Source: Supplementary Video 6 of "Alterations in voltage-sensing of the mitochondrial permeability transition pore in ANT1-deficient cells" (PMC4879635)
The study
The authors test whether the mitochondrial protein ANT1 affects opening of the permeability transition pore. They use human fibroblasts with partial or no ANT1 and mouse C2C12 muscle cells with Ant1 knocked down, and they follow mitochondrial shape and volume in living cells.

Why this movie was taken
Going by the order in which the text names the movies, it is a C2C12 cell stably expressing shRNA against Ant1. This is not certain: the file has no descriptive caption or label, and it could be the scrambled-RNA control or a fibroblast. Mitochondria carry mito-DsRed2 (shown in grey), a red fluorescent protein targeted to mitochondria. The calcium ionophore calcimycin (2 µM) is added to load the cells with calcium; the metabolic condition (glucose, cyanide or uncoupler) is not stated. Widefield epifluorescence, 60x lens, 34 °C; the methods describe stacks of 16 planes, with 0.1 µm pixels (field about 51 µm). There are 118 frames; the interval is not given, and experiments ran up to 4 h.

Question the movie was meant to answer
Does the shape of the mitochondria change after calcimycin, and if so when and how?

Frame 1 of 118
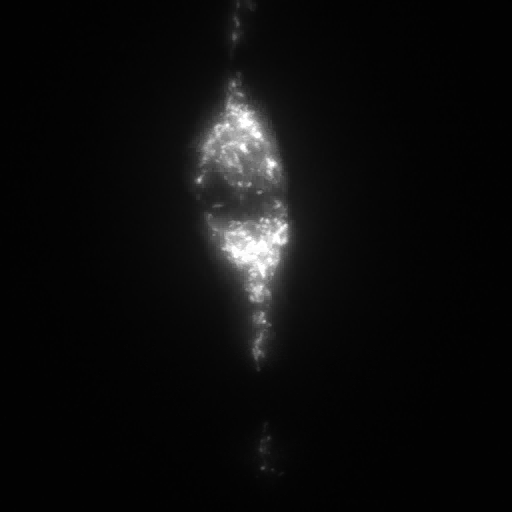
The mitochondria of this spindle-shaped cell, probably an Ant1-depleted C2C12 myoblast, still hold mito-DsRed2 in their matrix, so their inner membranes are intact enough to retain a protein. They crowd at both ends of a dark, unlabelled band that is most likely the nucleus, with a few lying over or under it, and they extend in thin files along the two cell processes. Where they are sparse enough to resolve, they look like small grains and short rods, with no obvious swollen spheres or rings. In the packed clusters, out-of-focus light hides single outlines, so a more connected network there cannot be excluded.

Normally, respiration polarises the inner membrane, ANT1 exchanges ADP for ATP across it, and that voltage draws calcium in through the uniporter. Calcimycin carries calcium across membranes and raises cytosolic calcium. Excess matrix calcium can open the permeability transition pore; water then follows solutes in, and the matrix swells. Calcium can also drive Drp1-dependent fission, so fragmentation alone would not prove pore opening. The test is whether these mitochondria round up and widen, and when. The short forms may be this cell's resting state or an early response, since the frame does not show when calcimycin was added.

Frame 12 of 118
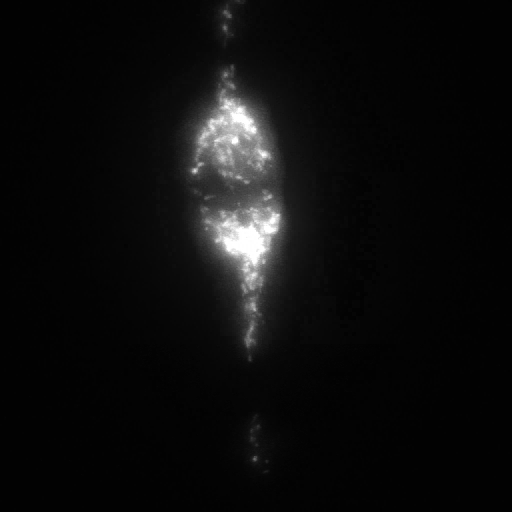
The mitochondria keep their shape over this interval, with no sign yet of the swelling expected from sustained pore opening. Individual organelles can be followed throughout: the bright grain among the mitochondria on one side of the nucleus, the row of short rods along that nuclear edge and the thin file in the longer process all stay narrow and in nearly the same arrangement. The cell body and both processes shift together, so this is mostly drift rather than mitochondrial transport. A few small mitochondria over or under the nucleus come and go, probably by moving slightly or leaving focus.

A rounded, unlabelled gap becomes clearer among the mitochondria at the opposite nuclear edge. It may be a vacuole or another organelle excluding them, but focus could also reveal it. Either calcimycin has not yet been added, or matrix calcium remains below the level that triggers swelling; brief, low-conductance pore opening would not necessarily alter shape. The denser cluster's brighter core is saturated, so it is not evidence of swelling.

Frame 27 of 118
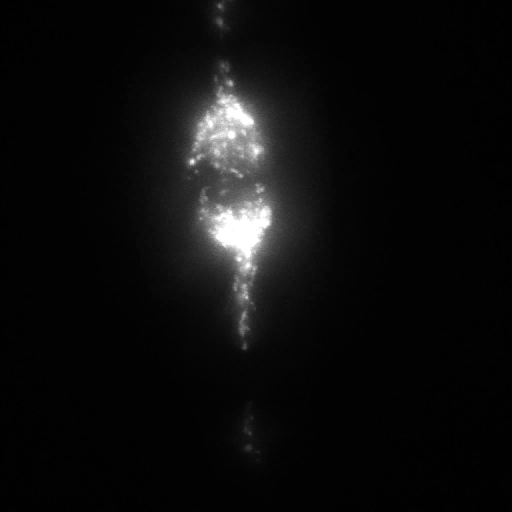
The cell has barely begun to shorten, and its mitochondria show at most an early shift toward rounder grains. Those far out along the longer process draw about 2% (0.7 µm) closer to those in the opposite process, while the bright part of the cell body keeps its width. A broad out-of-focus glow grows steadily around the body through the interval. Mitochondria piling up in depth in a thickening cell could cause it, but the distal mitochondria dim and soften meanwhile, so a slow loss of focus is more likely. The larger saturated area in the denser cluster could come from either.

Mitochondria in the processes look more beaded, which could reflect fission or shortening. However, the row of rods along the nuclear edge and the rod in the longer process persist. No rings or clearly widened spheres appear, so large-scale matrix swelling is not evident. DsRed2 remains within discrete organelles, with no obvious loss to the cytosol. The rounded gap is now harder to see, weakening the case for a stable vacuole.

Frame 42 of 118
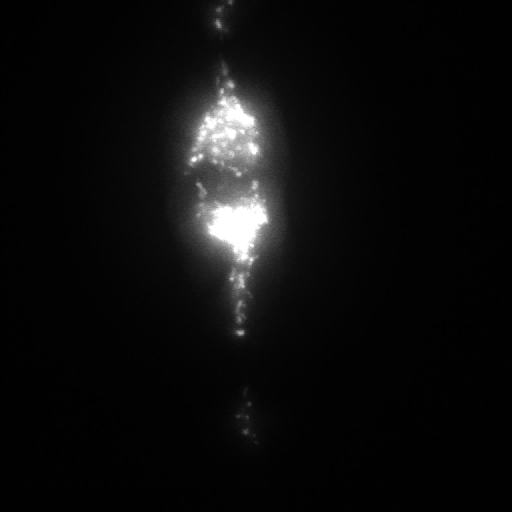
The cell is slowly shortening along its long axis, while its mitochondria become more grain-like without clear large-scale swelling. Mitochondria at the tip of the longer process and those farther out move steadily toward the nucleus, while those in the opposite process stay nearly in place or edge inward, so drift alone does not explain it. The two ends draw about 4% closer. Actomyosin contraction or weakening adhesion, possibly driven by calcium, could pull the process in.

Most mitochondria beside the nucleus now look like compact grains. The rod next to the bright grain becomes less distinct late in the interval, and a small group at the nuclear margin clumps and then spreads again. At the tip of the longer process one mitochondrion stands out as a round grain, then becomes a short rod, so a round outline here is not a fixed end state. Fission or shortening elsewhere is plausible, but sharper focus after mid-interval also resolves grains better. DsRed2 stays in discrete organelles, with no rings.

The broad glow collapses into a compact halo in a single frame, just as distal mitochondria sharpen and mitochondria over the nucleus fade, so it came from defocus rather than from a thickening cell.

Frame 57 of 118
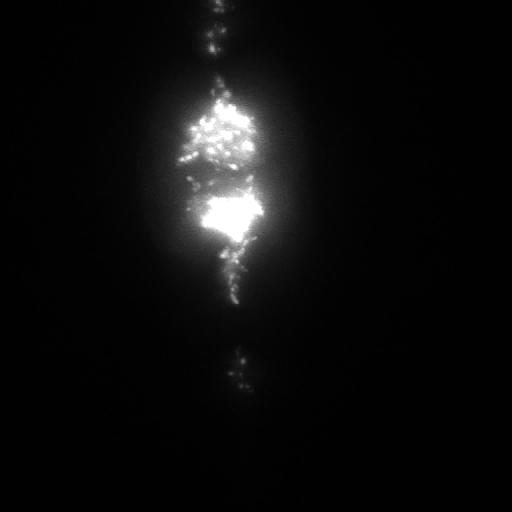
The cell is now contracting from both ends, and the contraction speeds up. Mitochondria in the process that had barely moved are travelling steadily toward the nucleus, and others follow them into view, while the longer process keeps retracting. The span between the outermost mitochondria I can follow shortens by roughly one-sixth; its loss per frame about doubles in the first half of the interval, then holds near 0.6 µm. Neighbouring mitochondria keep their order, so the cytoplasm is probably being hauled in as a whole by actomyosin tension or failing adhesion, rather than each organelle being carried by motors. Both clusters shorten along the cell axis, and the denser one packs tighter at its tapered base. The halo widens slowly again; thickening of the cell body could contribute, but so could renewed focal drift.

The mitochondria are still not clearly swelling. The one at the process tip lengthens from about 0.7 to 1.0 µm along the process and becomes no wider, the opposite of rounding, so it is either stretched or turned into the plane of view. A row of short rods or grains persists at the nuclear edge. Beside the nucleus, a small chain resolves into a grain and a fainter rounded body, which could be local fission or rounding, or just movement through focus.

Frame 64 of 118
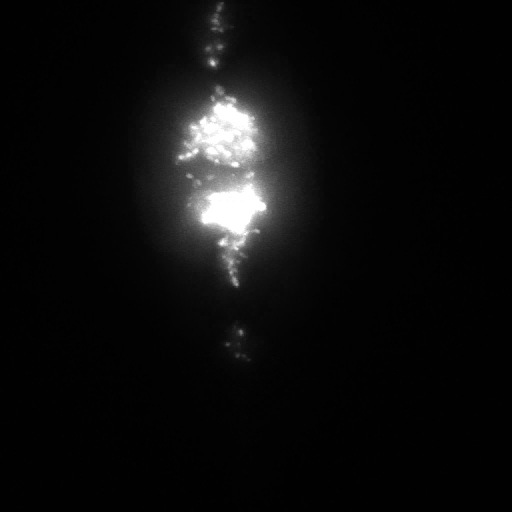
The cell keeps pulling in from both ends at about the pace it had reached by the end of the last interval. Its outermost trackable mitochondria close by roughly another seventh of their span in half as many frames, if frames are evenly spaced. Those farthest out along the longer process travel most, those at its tip less, and those beside the nucleus least, while the gaps between groups shrink. That gradient fits cytoplasm shortening along its length. The tightly packed clusters also edge closer across the nucleus, consistent with a cell body rounding up; the growing halo would fit thickening but also slow loss of focus. Calcium-activated actomyosin and loosening adhesions remain the probable causes, though neither is labelled.

Swelling is still unproven. The row of rods at the nuclear edge persists, the mitochondrion at the process tip is still a rod about twice as long as wide, and others in the processes stay narrow. A few at the apex of the looser cluster look broader and softer, possibly early rounding, but a thickening cell would also lift them out of focus. DsRed2 shows no clear escape from the organelles; the growing haze is explicable by out-of-focus mitochondria.

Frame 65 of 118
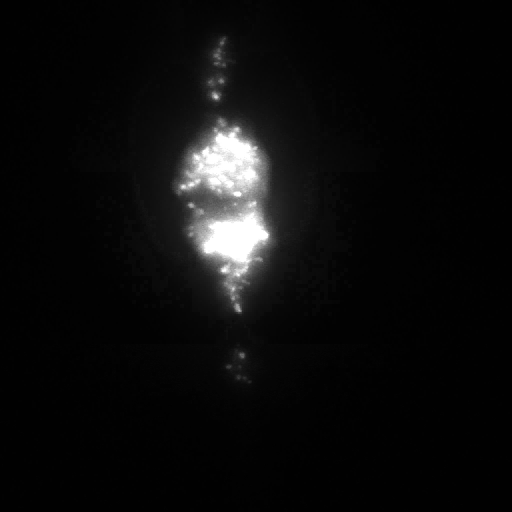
The cell shortens more in this single frame than in any earlier one, while its mitochondria do not visibly swell. The whole cell jumps about 3 µm along its axis, which is a repositioning rather than cell movement. Relative to the nucleus, the distal mitochondria of the longer process have moved inward most, by nearly 1 µm, and those of the opposite process by roughly half that, so the cell's two ends are about 4% closer. That is about twice the recent loss per frame, so recording was probably interrupted and more time passed here than between other frames. Neighbours keep their order and nuclear-side mitochondria their arrangement, consistent with continued retraction of the cytoplasm.

The broad halo collapses abruptly to a compact glow around the cell body, while the mitochondria hardly change. That is too sudden for cell flattening and points to refocusing, so the earlier widening of the halo is weak evidence of thickening. The tighter glow extends past the clusters, but a similar faint glow already outlined the cell in the first frame, so it is not evidence of DsRed2 newly leaking into the cytosol. The row at the nuclear edge persists as three compact beads and the rod at the process tip is still elongated, arguing against large-scale matrix swelling so far.

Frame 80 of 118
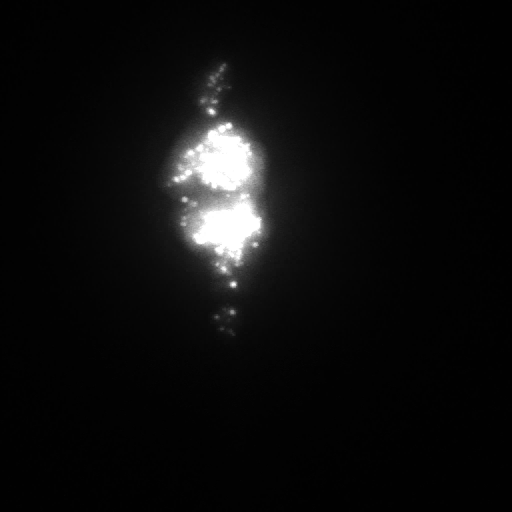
Two isolated rods now shorten into compact spheres, while the cell keeps retracting. The one beside the tapered base of the denser cluster and the one at the process tip both shorten over the first eight to nine frames and then stay round. The tip mitochondrion falls from about 0.9 to 0.55 µm in length, with almost no gain in width, and brightens as it shortens so that its total DsRed2 signal stays about the same. That fits the same matrix drawn into a shorter body, or a rod turning end-on, better than a large gain in volume. It was also round once before it lengthened, so reorientation remains possible. The beads in the row at the nuclear edge become slightly plumper, partly because they approach saturation.

The change is not cell-wide. The bright oval mitochondrion in the opposite process keeps its elongated outline, and a separate grain beside the nucleus keeps its width. Pore opening with matrix swelling would round mitochondria, but so could fission or the calcium-induced shape transition attributed to the outer-membrane protein Miro1 (PMC6798875). DsRed2 stays in the organelles; the faint haze around the cell is no clear sign of leakage.

The outermost mitochondria draw about a fifth closer, and the looser cluster packs into a saturated mass.

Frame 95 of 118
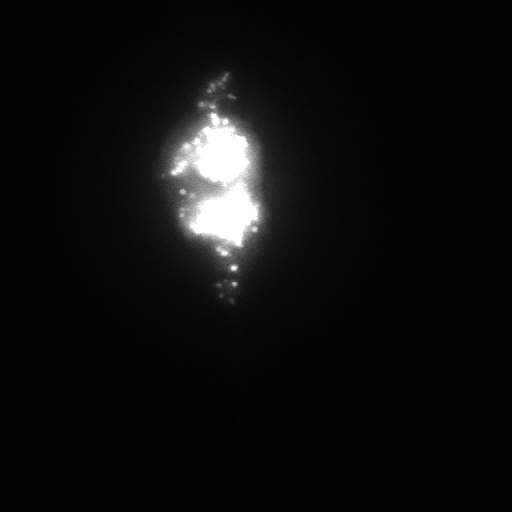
The cell keeps drawing in its processes but more slowly, while the mitochondria that had rounded hold that shape and barely widen. The outermost ones close by about 15%, at little more than half the pace of the previous equal number of frames and slowing through the interval. Most of this comes from the longer process, where the distal group nearly catches up with the round body at its tip. In the opposite process, a bright grain is pulled against the apex of its cluster. Loss of adhesion or calcium-driven actomyosin tension still fits best, and the slowing may mean that little process is left to pull in.

Small grains at the tapered base of the denser cluster merge into its saturated glare, so the apparent fusion is more likely crowding than membrane fusion or swelling.

The round body at the process tip widens by less than a tenth, which weakens the case for rapid matrix swelling, though a limited volume gain remains possible. One dim mitochondrion in the opposite process still looks like a short rod, so rounding has not spread to every mitochondrion. Mito-DsRed2 still marks discrete organelles, with no clear release.

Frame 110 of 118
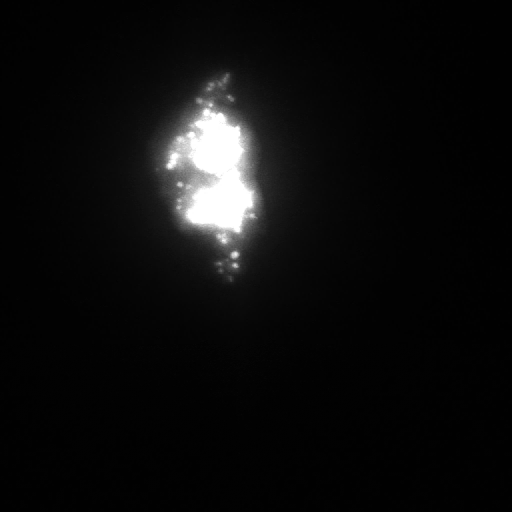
The cell is still contracting, but more slowly. Its outermost mitochondria close by about 9%, against about 15% over the previous equal number of frames, spread through the interval. In the longer process, the distal group bunches up behind the round body near the tip, which keeps its distance from the cluster. The two clusters also move closer across the nucleus and their bright masses join more broadly, probably through crowding in a rounding cell; saturation prevents reading this as fusion. Slack running out in the processes could explain the slowing.

The separate mitochondria remain compact, but the round body near the tip broadens gradually, by 10–15%, while the distal grain beside it stays equally narrow and sharp. That makes general blurring less likely and would fit limited matrix swelling of this one mitochondrion, or a second organelle merging with it in projection; a difference in depth could still contribute. The nuclear-edge row reads as plump beads of unchanged width, and a grain at the denser cluster's flank blurs late, so focus does change there. No large spheres or rings form, and mito-DsRed2 stays in discrete organelles, giving no sign of extensive inner-membrane rupture.

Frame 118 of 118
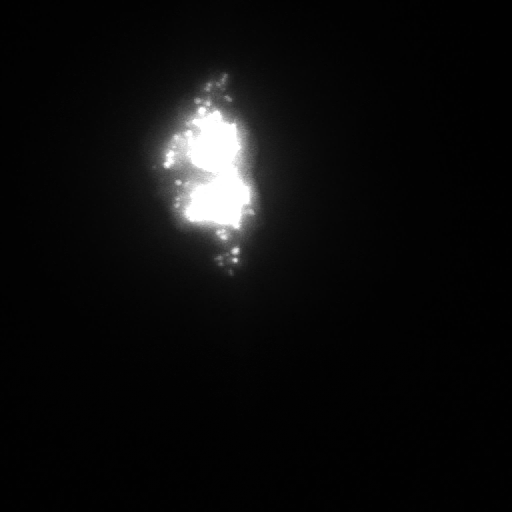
The cell is close to the end of its contraction, and its mitochondria stay compact without further swelling. The outermost mitochondria close by only about 3% in these eight frames, slower than before even allowing for the shorter interval. Nearly all of it comes from the remnant of the longer process, and the saturated bridge between the clusters broadens, probably by crowding.

The round body near the process tip has stopped broadening, and the nuclear-edge row remains separate plump beads, so any swelling of that body has levelled off rather than progressed. One mitochondrion at the denser cluster's flank becomes broader and curved, but alone it could be tilting or defocus.

Across the movie, the clearest shape change is the rounding of two isolated rods soon after frame 65, well after contraction had begun; the visible mitochondria as a population never convert to spheres. Calcium-driven reshaping, or pore opening with limited swelling, could explain the local change. Mito-DsRed2 still marks discrete organelles, arguing against widespread inner-membrane rupture, but saturation hides most mitochondria, and without a volume measurement or a matched control the role of ANT1 stays open.

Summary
Mitochondria take up calcium through the uniporter, driven by the voltage across their inner membrane. Overload can open the permeability transition pore, and water entry then swells the matrix. Mito-DsRed2 shows the shape of that matrix compartment. In frames 1–12 the mitochondria of this spindle-shaped cell, probably an Ant1-depleted myoblast, were grains and short rods, crowded at both ends of the nucleus and strung along two processes. Shortening was clear by frame 42, involved both ends soon after, was fastest between about frames 50 and 65 and then slowed steadily. The outermost mitochondria moved inward with their order largely kept, so calcium-driven actomyosin tension or failing adhesion probably pulled the cytoplasm in. From frame 64 to 118 their span fell by about 44%, from 35 to 20 µm. Two isolated rods became compact spheres between frames 65 and 74, with little gain in width; one then broadened modestly between about frames 90 and 108. DsRed2 stayed in discrete organelles, and I saw no large spheres or rings. The perinuclear masses packed together and saturated. The frame interval is unknown, and a repositioning at frame 65 probably hides a pause, so I cannot give times or rates.

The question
Partly. A few separate mitochondria change shape: two rods shorten to spheres over frames 65–74, after contraction began, and beads at the nuclear edge become slightly plumper. An oval mitochondrion in the opposite process and other isolated grains do not change, and the typical elongation of the resolvable mitochondria is the same at the start and end. In four other DsRed2 movies of this paper (Supplementary Videos 1, 3, 5 and 7) threads and rods across the cell turn into bright spheres within a limited run of frames; I saw no such cell-wide conversion here. This cell may have resisted the transition, or its mitochondria, already short at frame 1, had less shape left to change. Modest volume gain remains possible, and saturation hides most mitochondria. When calcimycin was added is not marked, so delay cannot be measured. The conditions of the other movies are not stated, so the comparison cannot reveal ANT1's role.

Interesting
1. The cell retracts before the clearest rounding. Calcium may act on the cytoskeleton before matrix shape, or retraction may itself compact the mitochondria: the tip mitochondrion first lengthened as its process drew in, then shortened. The order is fairly certain for the organelles I could follow; the cause is not. Blocking myosin with blebbistatin while imaging cytosolic calcium would separate these, though myosin II also aids ionophore-induced fission (PMC4755738).

2. Mitochondria in the processes move inward mostly in order, those farthest out travelling most. They may be tethered to a shortening cytoskeleton rather than carried by motors. I am moderately sure. Imaging labelled microtubules, actin and plasma membrane, then disrupting each filament system, would test this.

3. The unlabelled nuclear band narrows, and a saturated mass bridges it by frame 95. The nucleus could be compressed, condensing as the cell dies, or covered by mitochondria as the cell rounds. The bridging is clear, but its cause is unknown. A DNA dye in three-dimensional stacks, with a membrane-permeability dye and a caspase reporter, would distinguish these.

